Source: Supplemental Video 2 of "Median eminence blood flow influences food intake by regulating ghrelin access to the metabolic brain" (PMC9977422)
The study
The authors use light to activate NG2-positive cells (mainly pericytes and smooth muscle cells on vessel walls) in the median eminence, at the base of the mouse brain, and test what this does to local vessels, blood flow, hormone access and feeding.

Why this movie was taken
It is an example recording of vessels during light stimulation. The mouse is an anaesthetised NG2-ChR2-tdTomato animal, whose NG2-positive cells carry the blue light-sensitive channel ChR2. The median eminence was exposed from below and filmed live by epifluorescence, in a single plane. Grey signal is injected fluorescent 150 kDa dextran, which labels blood plasma; red blood cells appear as dark shadows. Single panel. The printed clock runs from 0 to 23 s; blue laser flashes (473 nm, 50 ms, 1 Hz) start at 10 s. Acquired at 150 frames/s; stated field 505 × 252 µm. The white arrowhead marks one vessel picked out by the authors.

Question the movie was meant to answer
Does light stimulation of NG2-positive cells change anything about the vessels, and if so what, when and where?

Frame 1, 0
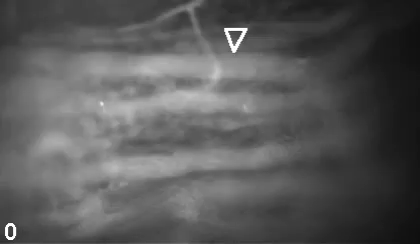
The median eminence is where hypothalamic nerve endings release hormones into blood bound for the pituitary. Arterial blood feeds a bed of leaky, fenestrated capillaries that drain into portal vessels. NG2-positive pericytes and smooth muscle cells wrap the vessel walls, and elsewhere in the brain such mural cells set diameter, and so resistance and flow. Here they carry ChR2. Blue light should let cations in and depolarise them, and probably calcium entry would then drive contraction. The test is whether that narrows vessels or alters flow, and whether any response is local to certain segments.

At clock 0 no blue flash has been given, so this is the resting state. Several wide, roughly parallel vessels are filled with dextran-labelled plasma, so they are open and perfused; they are probably portal vessels or large collecting capillaries. The authors' arrowhead points to the uppermost, about 25–30 µm across by the stated field. A much thinner branched vessel runs across it and fades near the next wide one; whether they connect cannot be told from one plane. The mural cells themselves are not visible, so their tone must be read from lumen width. Individual red cells are not resolved, and a single frame cannot give flow speed or direction.

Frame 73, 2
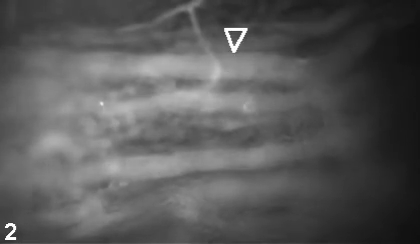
The vessels hold a steady resting calibre over these two seconds, before any blue light. The arrowhead vessel, its wide neighbours and the thin branch crossing it keep the same course and lumen width, so the mural cells show no sign of changing their tone spontaneously. This is only a short baseline: in other brain vessels, spontaneous vasomotion often cycles over about ten seconds, so a slow rhythm could still appear before the flashes begin.

The dextran stays about equally bright along the lumens, which means plasma filling is maintained. Blood is probably moving fast: the fine texture inside the lower wide vessel is replaced almost completely from one frame to the next and fluctuates about three times more than the tissue beside it, as expected if red cells stream past too quickly to be followed singly. No dark plug of packed red cells settles in the arrowhead vessel, giving no hint of a stall.

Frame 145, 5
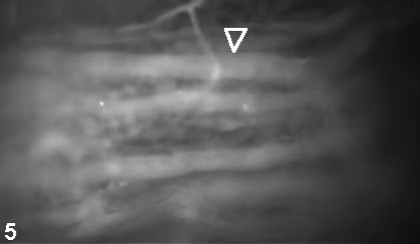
The resting state holds to clock 5, halfway through the baseline: the arrowhead vessel, its wide neighbours and the thin crossing branch keep their lumen width and course, so the mural cells still show no visible change in tone. Five seconds without drift makes fast spontaneous constriction less likely, though a slower rhythm is not excluded. The tissue also stays in place, with little displacement from breathing or pulse, so a later narrowing should be readable as a real change in calibre.

The darker strips between vessels do not fill in with dextran. Median eminence capillaries are known to be fenestrated, but a 150 kDa tracer is large and probably crosses their walls slowly, so no leakage shows over these seconds; out-of-focus haze could hide a small amount. The small bright specks stay put rather than travelling with the blood. Within the wide vessels the texture keeps turning over faster than it can be tracked, so blood is probably still streaming through them briskly, at a speed these frames cannot give.

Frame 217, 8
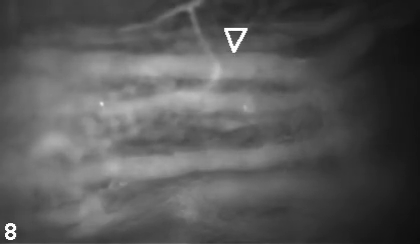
The vessels remain in their resting state through clock 8, two seconds before the first blue flash. The arrowhead vessel, its wide neighbours and the thin crossing branch all keep their lumen width, and dextran-labelled plasma fills them as before. The mural cells therefore still show no visible net contraction or relaxation, and no vessel stalls or empties.

This stability also serves as a control: the vessels have been under imaging light throughout, yet nothing has narrowed progressively. If that light were strongly opening ChR2, a drift in calibre might have been expected by now, although a steady tone set before recording began cannot be ruled out. Eight quiet seconds still cover less than one full cycle of slow vasomotion, so timing relative to the flashes will matter when judging any later change. Texture in the wide vessels still turns over from frame to frame, and a few short streaks in the lower one run away from the arrowhead end; most of the blood passes too fast to be timed.

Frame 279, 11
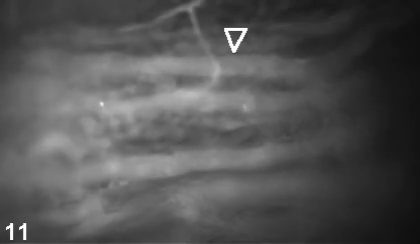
The arrowhead vessel starts to constrict almost as soon as the blue flashes begin. Its width and plasma signal are steady until the first flash, just before the clock turns 10; within about 0.3 s both margins begin to draw inward and the dextran signal starts to fall. By clock 11 the lumen has lost roughly a fifth of its width on the far side of the thin branch and about a tenth near the arrowhead, and its signal is down by about 12%, against about 3% in tissue away from it. The thin branch keeps its calibre and the wide neighbours do not narrow.

The timing fits ChR2 depolarising mural cells, with calcium entry probably starting contraction; optogenetic constriction of cortical arterioles, using a related opsin, also begins about 0.27 s after light (PMC9481242). In epifluorescence a shallower plasma column gives less signal, so the dimming goes with the narrowing.

Blood in the lower wide vessel begins to slow as well. Texture that was replaced every frame now holds together as short streaks, all moving away from the arrowhead end. Its walls have not moved in, so something upstream or downstream of it is probably restricting the flow.

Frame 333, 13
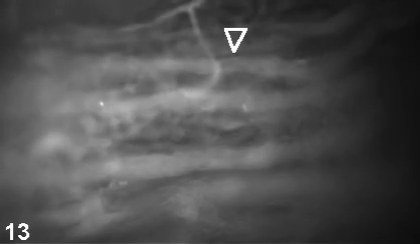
The arrowhead vessel keeps constricting as the flashes continue, and both margins move further in. By clock 13 it has lost about 40% of its resting width on the far side of the thin branch, nearly 30% near the arrowhead and about a quarter beyond it. Tissue on either side shifts slightly toward the vessel from opposite directions, which a stage drift or focus change would not produce; the wall itself is pulling in. An oblique vessel beyond the arrowhead end also narrows and dims, so the response is not confined to one vessel. The thin branch keeps its width.

The larger change is in blood flow. In the lower wide vessel, plasma and red cell texture slows from about 100 µm/s just after clock 11 to about 25 µm/s at clock 13, and in the vessel next to the arrowhead vessel it falls to a crawl of several µm/s. Neither vessel narrows visibly. Their flow has probably collapsed because resistance rose elsewhere, most simply in constricting vessels that feed them, though a block downstream would look similar. Mural cells are probably contracting after repeated ChR2 depolarisation, with too little time to relax between flashes.

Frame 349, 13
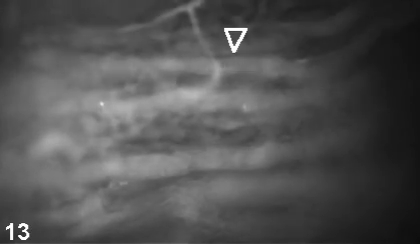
The mural cells around the arrowhead vessel appear to be holding their contraction. Over this fraction of a second, still within clock 13, the lumen stays narrowed, and neither margin moves clearly further in or back out. The interval ends as a new flash arrives, and its stray light briefly brightens the whole field, so the slight gain in signal is not refilling. The lumen is not visibly twitching open and shut with each pulse. That fits slow muscle mechanics: ChR2 itself closes within tens of milliseconds, but calcium and the contractile machinery it activates probably take seconds to recover, so successive flashes could sum into steady tone.

The neighbouring wide vessels and the thin branch keep their calibre, yet the wide vessels look patchy because their blood is now slow enough to show its structure. Bright plasma and darker, probably red-cell-rich patches creep along the lower one at about 20 µm/s, away from the arrowhead end. No vessel closes.

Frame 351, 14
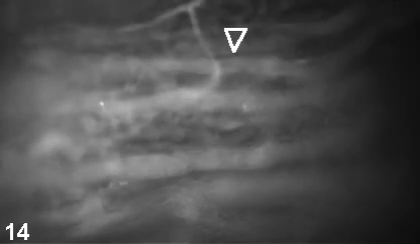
The arrowhead vessel stays constricted as the clock turns to 14, with its margins close to where they were at clock 13. Most of the loss of calibre therefore came earlier, and the mural cells are probably now sustaining tone rather than shortening much further.

The field as a whole is slightly dimmer than a moment ago, in vessels, tissue and stationary specks alike, because the stray light of the last flash has ended. This is not a new loss of plasma and gives no sign that constriction is spreading to the next wide vessel.

The thin branch stays open and no vessel closes. Less than a tenth of a second is too short to show the slow creep of blood in the wide vessels.

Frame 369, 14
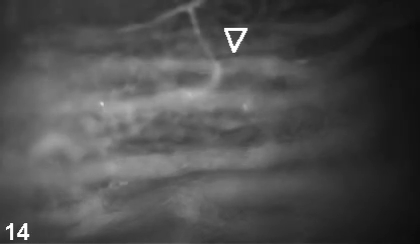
The arrowhead vessel keeps its constricted calibre through the rest of clock 14. On the far side of the thin branch the lumen stays about 40% narrower than at rest, so the mural cells there are probably holding tone against the pressure inside. Near the arrowhead the lower margin has begun to ease out very slightly. Four seconds or so into stimulation, the response looks more like a plateau than a progression toward closure.

Blood in the neighbours keeps creeping. The patches of plasma in the lower wide vessel move at under 20 µm/s, away from the arrowhead end, and those in the next wide vessel more slowly still, while the walls of both stay in place. The thin branch also stays open at its earlier width. Wide, open vessels with almost no flow suggest that their supply has been throttled, rather than that their own walls have contracted.

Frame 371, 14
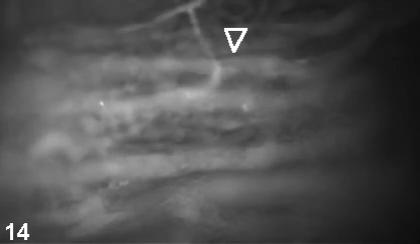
The vessels do not visibly change over this brief interval, which catches another flash arriving. The arrowhead vessel keeps its narrowed calibre, the next wide vessel and the lower one stay filled with labelled plasma, and the thin branch remains open. Vessels and tissue brighten together by a few percent from the stray flash light, so this does not report a change in filling.

No wall moves inward as the light comes on, in keeping with a plateau in which the mural cells are probably already holding tone. The interval is too short to show a mechanical response to this flash, which would take longer to develop, or whether the cells relax between flashes.

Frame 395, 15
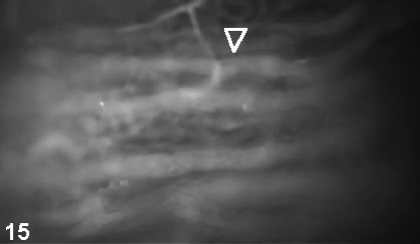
The mural cells around the arrowhead vessel are probably holding their contraction through roughly one complete flash cycle, but not equally everywhere. On the far side of the thin branch the lumen stays about 40% narrower than at rest. Near the arrowhead the lower margin eases back, so that stretch recovers from about 30% narrower at its tightest to a little under 20%, and its plasma signal rises while the rest of the field continues to dim. Cells there may be escaping from contraction, or pressure building behind a tighter segment may be stretching the wall. No separate twitch accompanies the flashes: at 1 Hz, any relaxation between them is too small to see.

The next wide vessel, the lower one and the thin branch keep their calibre. Blood in the lower vessel still creeps at about 15 µm/s, slower than before, and about 6 µm/s in the next one. About five seconds into stimulation, the narrowing is partial with no closure, while flow in the neighbours is nearly gone.

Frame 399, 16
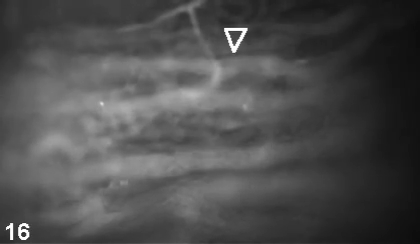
The arrowhead vessel stays constricted as the clock turns to 16, about six seconds into stimulation, and neither margin moves beyond frame-to-frame flicker. The clock number changes, but this is only a fraction of a second, so it extends the plateau slightly and says little about relaxation between flashes. The mural cells are probably still holding tone.

The thin branch stays filled with labelled plasma where it crosses the narrowed vessel, then curves toward a bright stretch of the next wide vessel. This makes a junction there plausible, more so than the first note suggested, although overlap at different depths could look the same in one plane. If they do connect, the branch could be a small feeder whose calibre is not reduced. The wide neighbours keep their width, so their slowed blood is not explained by their own walls closing in.

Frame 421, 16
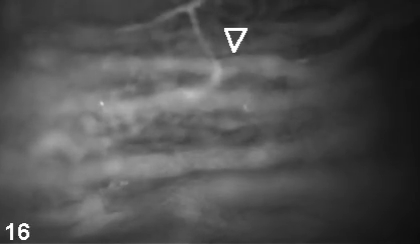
The constricted state persists through most of clock 16, with no visible further narrowing or recovery of the arrowhead vessel. Its margins hold for nearly a full flash cycle, so the mural cells are probably maintaining contractile force across the gap between pulses.

The bright patch where the thin branch meets the next wide vessel stays nearly fixed, while fainter plasma texture creeps past in that vessel at only a few µm/s. The patch is therefore probably structural, either a junction or two plasma-filled lumens overlapping in depth, though at this speed trapped plasma would also look almost still. If it is a junction, the branch remains open. In the lower wide vessel patches of plasma move at about 12 µm/s, still in the same direction. The wide neighbours keep their calibre, so their blood has slowed without visible constriction of their own walls.

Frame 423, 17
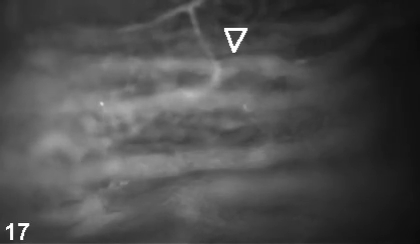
The arrowhead vessel stays narrowed as the clock reaches 17, about seven seconds into stimulation, with neither margin moving further in or recovering over this instant. Mural cells are therefore probably still holding tone. Apart from the partial easing near the arrowhead after clock 13, the vessel has not escaped from constriction despite continued flashes, as could happen if ChR2 desensitised strongly or the cells' calcium response ran down.

The plasma signal dips slightly in the arrowhead vessel, the thin branch, the wide neighbours and the tissue between them alike. The stray light of a flash has just ended, so the shared dip is not a loss of filling. The thin branch and the bright patch at its possible junction keep their shape, and no vessel closes.

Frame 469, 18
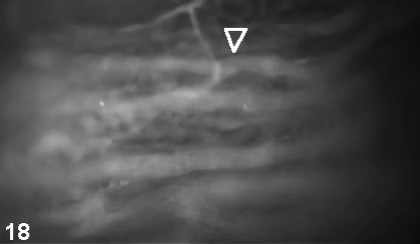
The arrowhead vessel remains constricted about eight seconds into stimulation, and its margins neither close further nor recover to rest over this interval of nearly two flash cycles. On the far side of the thin branch it is still about 40% narrower than at rest; near the arrowhead it is about 20% narrower. The mural cells are probably still sustaining tone.

The thin branch keeps its calibre, both above the arrowhead vessel and where it curves toward the next wide vessel, although its signal fades along with the rest of the field. The bright patch at the possible junction becomes more drawn out; the labelled plasma in that vessel is creeping along slowly and may be spreading the patch. Blood in the lower wide vessel has slowed further, to about 9 µm/s. The wide neighbours keep their width, so the bed is open but barely perfused along these stretches.

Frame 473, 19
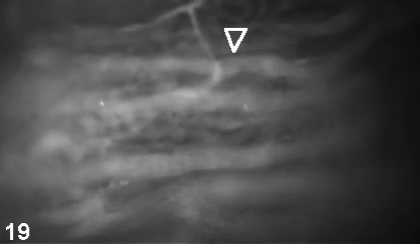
The arrowhead vessel is still constricted as the clock turns to 19, about nine seconds into stimulation, and its margins do not move over this fraction of a second. The mural cells are probably still holding tone, but the interval is too short to test relaxation between flashes, even though one flash falls within it.

The thin branch keeps its width and stays filled with plasma along its curve toward the bright patch on the next wide vessel. The branch therefore still appears spared, and the wide neighbours keep their calibre. Their blood moves only about a micrometre in this time, too little to see, so the interval adds nothing on flow.

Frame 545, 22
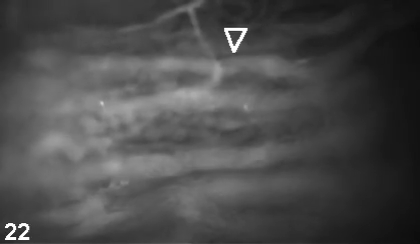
The arrowhead vessel remains constricted through about 12 seconds of stimulation, with no clear relaxation or further closure over roughly three more flash cycles. It stays about 40% narrower than at rest on the far side of the thin branch and a little over 20% near the arrowhead. Its mural cells are probably still holding tone, and continued pulses have not visibly exhausted the response.

Blood in the wide neighbours has nearly stopped. Around clock 20 the signal in the lower wide vessel separates into a brighter stretch with a rounded end and a dimmer stretch beyond, and this boundary creeps only about 6 µm/s up to clock 22. At that pace plasma and red cells can probably settle into uneven patches instead of being mixed by brisk flow. The walls do not move in, so this vessel is slowed by resistance somewhere else along its path.

The thin branch keeps its calibre and remains open, and only its signal fades with the rest of the field.

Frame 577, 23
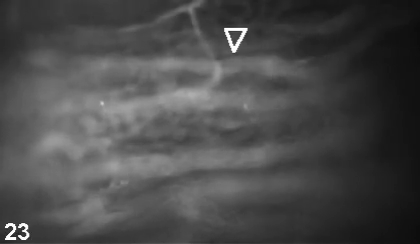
The arrowhead vessel is still constricted at the end of the recording, about 13 seconds into stimulation. Over this last flash cycle neither margin closes further or recovers, so its mural cells are probably still holding tone.

In the lower wide vessel the boundary between brighter and dimmer plasma keeps creeping a few µm/s without any movement of the walls, and softens as it goes. The blood there is almost stalled. The thin branch remains open at its resting width.

Overall, the movie shows a partial constriction that begins within about 0.3 s of the first flash, is mostly complete by clock 13 and then holds, apart from a partial easing near the arrowhead. Over the same few seconds blood in the wide neighbours slows from too fast to follow to a crawl, although they do not narrow. The movie ends without a light-off period, so reversibility is untested. Direct contraction fits the speed and size of the narrowing best, and reduced supply from constricted vessels is the likeliest reason for the slowed flow.

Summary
The median eminence passes hypothalamic hormones into leaky capillaries that drain toward the pituitary. Elsewhere in the brain, mural cells on vessel walls set calibre and so resistance; here they carry ChR2, so blue light should depolarise them and probably raise calcium to drive contraction. Until the first flash, just before clock 10, the vessels rested: widths were steady, and blood texture in the wide vessels was replaced every frame, too fast to follow. Within about 0.3 s both margins of the arrowhead vessel began to draw in. By clock 13 it had lost about 40% of its width on the far side of the thin branch and nearly 30% near the arrowhead, where it eased to about 20%; the rest held to clock 23 without closure. An oblique vessel beyond the arrowhead end also narrowed. The wide neighbours and the thin branch did not, yet blood in the neighbours slowed sharply: in the lower one from about 100 µm/s just after clock 11 to about 25 µm/s at clock 13 and a few µm/s at the end. Mural cells are probably holding tone in some vessels and so starving others of flow.

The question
Yes: after light stimulation begins, some vessels narrow and blood flow in their neighbours collapses. The frames at clock 0 and 11 show rest and onset, and those at 13, 17 and 23 the sustained state; slow blood shows as patches creeping along the wide vessels, away from the arrowhead end, from clock 12 onward. The flat baseline, the onset at the first flash and the tissue drawn toward the vessel from both sides argue against drift. The whole field also dims by about 16% after the flashes start; less plasma in the bed or a small focus change could explain that. This movie has no opsin-negative control, but in the companion recording a control mouse given similar flashes shows almost no dimming and no change in vessel texture. The mural cells are unseen, recovery is untested because there is no light-off period, and flow in the arrowhead vessel itself could not be timed.

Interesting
1. Flow fails in vessels that do not narrow. The likeliest cause is constriction of their feeders, perhaps including the vessels seen narrowing; a block downstream is possible. I am confident of the slowing and unsure of the site. Following the same blood path upstream, with a light spot moved along it, would test this.

2. The narrowing looks active. It starts as fast as optogenetic constriction in cortical arterioles (about 0.27 s), where venules narrow by only about 1–3%, probably passively (PMC9481242). A 40% loss is hard to explain by reduced filling alone, so this vessel may be a muscular supply vessel, which is a guess. Mapping smooth muscle actin and tdTomato on it would test that.

3. Constriction is sustained with no twitch per flash, but the stretch near the arrowhead partly reopens between clock 13 and 16 while its neighbour stretch does not. Cells there may escape, or pressure may stretch them. Calcium imaging with varied flash rates and a light-off period would separate these.

